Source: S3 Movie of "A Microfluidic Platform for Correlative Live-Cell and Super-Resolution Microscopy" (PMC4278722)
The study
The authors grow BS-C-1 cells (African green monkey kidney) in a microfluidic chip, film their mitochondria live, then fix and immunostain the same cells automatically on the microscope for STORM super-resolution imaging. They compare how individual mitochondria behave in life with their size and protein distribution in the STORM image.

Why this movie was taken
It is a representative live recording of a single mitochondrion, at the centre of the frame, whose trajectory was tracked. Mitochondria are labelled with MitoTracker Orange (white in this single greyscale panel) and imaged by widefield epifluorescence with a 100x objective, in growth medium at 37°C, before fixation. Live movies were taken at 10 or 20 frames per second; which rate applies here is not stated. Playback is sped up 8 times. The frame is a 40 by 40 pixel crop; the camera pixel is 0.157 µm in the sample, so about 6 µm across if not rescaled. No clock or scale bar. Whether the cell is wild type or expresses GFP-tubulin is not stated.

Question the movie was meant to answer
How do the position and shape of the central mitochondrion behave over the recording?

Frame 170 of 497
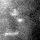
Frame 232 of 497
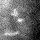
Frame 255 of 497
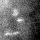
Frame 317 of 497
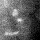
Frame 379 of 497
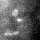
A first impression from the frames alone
A hooked mitochondrion takes in its arm and becomes a rounded body with a dimmer middle. The frames show a hook with a clear lower arm up to about frame 170. The arm is shorter in frames 185 to 232, nearly gone by 241, and does not return. From about 341 the body often has a brighter rim and dimmer middle (355, 411, 426, 468, 489, 497). The notes report roughly constant total signal, which argues against shedding a piece or bleaching. Mitochondria elsewhere can become loops or indented globules through curling, swelling or light stress. A seconds-scale conversion in one organelle while two close neighbours stay tubular is not explained by the background. Curling, swelling and turning in depth remain open.

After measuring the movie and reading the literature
A hooked mitochondrion draws in its short arm
In one film, one small hook-shaped mitochondrion drew in an arm of about a third of a micrometre over roughly five seconds and stayed a compact oval without losing dye; whether the arm folded, shortened or tipped in depth, and whether a ring formed, could not be resolved.

One of the three mitochondria in this film, a neighbour of the tracked one, changes shape once. What could not be shown comes first: a dark centre closed on all sides is not established, depth was not recorded, and I found no STORM image identified as this field.

The arm loss itself is firm. Averages of 25 frames show a hook through about frame 175, a shortening arm to 250, and a compact oval to the end. The loss is centred on frame 202 and takes about 97 frames, about five seconds because the supplement equates 500 frames with 25 s. The tip travels about two pixels, a third of a micrometre.

The arm recedes rather than fading where it lies: a receding edge fits frames 176-225 four to five times better, though frames 226-250 do not discriminate. Its width does not grow, which argues against defocus. Total signal does not step and area does not increase; the arm box loses 388 units and the body box gains 416. Shedding and swelling are unlikely. One result counts against a clean picture: the rod widens during frames 151-300, then narrows, although the central mitochondrion keeps its width.

The dip between upper and lower lobes deepens from 0.04-0.09 to 0.14-0.19, with intervals that only just separate. An enclosed hole never exceeds 0.013, against 0.19-0.24 in a visible S2 loop. A small ring could still hide, since a simulated one gives as little as 0.009. Arc, ring and indented body cannot be separated.

My reading is that the arm was drawn into the body, by folding or by shortening. Tipping in depth is the main rival. The force, the membrane potential and any light stress are untested. Such behaviour looks ordinary in these cells: in S1 a loop opens into a rod whose arm then shortens into a rounded head, and in S2 a tubule folds. S4 and S5 show no such retraction in the sheets viewed.

The paper does not mention this neighbour, saying only that dynamic-slow mitochondria often change morphology. The nearest published result is the uncoupler-induced shortening of tubules into indented spheroids that look like rings. Lassos in control cells and seconds-scale curvature fluctuations also make this a small new case of a known kind. What remains is one undrugged, roughly five-second event, too small to resolve. A z-stack or the matching STORM image would decide.

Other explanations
1. The arm, or the organelle, tips in depth (about 18%). For: no z information; signal is conserved; the arm dims as it shortens; a 0.3 µm tilt could stay within the depth of focus. Against: the arm narrows rather than blurs, and the new outline lasts to the end, about 12 s.
2. Uncoupling-type collapse to an indented globule. This is the stressed version of the shortening reading and is counted within its 30%. For: known to take tube into a bulb with a dim centre. Against: no uncoupler, low light, no area gain and no dye loss, two neighbours stay elongated. Dye retention is weak evidence on potential.
3. Osmotic swelling (about 2%): area does not increase.
4. Shedding of the arm (about 2%): no fragment seen, body gains the signal.
5. Focus drift, bleaching or display scaling as the whole cause (about 3%): central width is steady and background fades smoothly; the rod's widening in frames 151-300 counts for it.
A true closed ring is a possible end-state of the main reading; neither shown nor excluded.

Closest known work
Nearest: PMC5762872 (opened by passages). After CCCP, tubular mitochondria shorten into globules that look like rings but are indented spheroids; some bent ones 'seemed to shrink into a ring shape'. Same: tube taken into a body with a dim middle, no fission. Differs: uncoupler, most mitochondria respond, rings expand, tens of seconds to minutes, shape known from EM. Left as new: one small event without a drug, in about 5 s, with no area growth.
PMC12377718 (opened by passages): lassos by tip-to-middle fusion in normoxic control cells; larger resolved loops, frames every 5 s.
PMC10008531 (opened by passages): cytoskeleton-dependent curvature fluctuations over seconds to minutes; no hook-to-oval event in the passages read.
PMC12211560 (abstract opening only): model of sphere-tubule transitions.

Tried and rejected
- Ring-maximum v centre test: 0.02-0.06 early, 0.04-0.11 late; cannot separate two lobes from a rim. Replaced by checks.
- Absolute shape fits: chi2/N 61 or more; ranking only.
- Tip-edge and width fits after frame 251: hit bounds, discarded.
- S1 crop as a hole control: values from 0 to 0.26 at different places in a network, so not a clean positive control; only the S2 loop is kept.
- My earlier statement that no other movie showed an arm being taken in was wrong: S1 does.
- Searches on Miro1, phototoxicity and folding mechanics: no closer match.

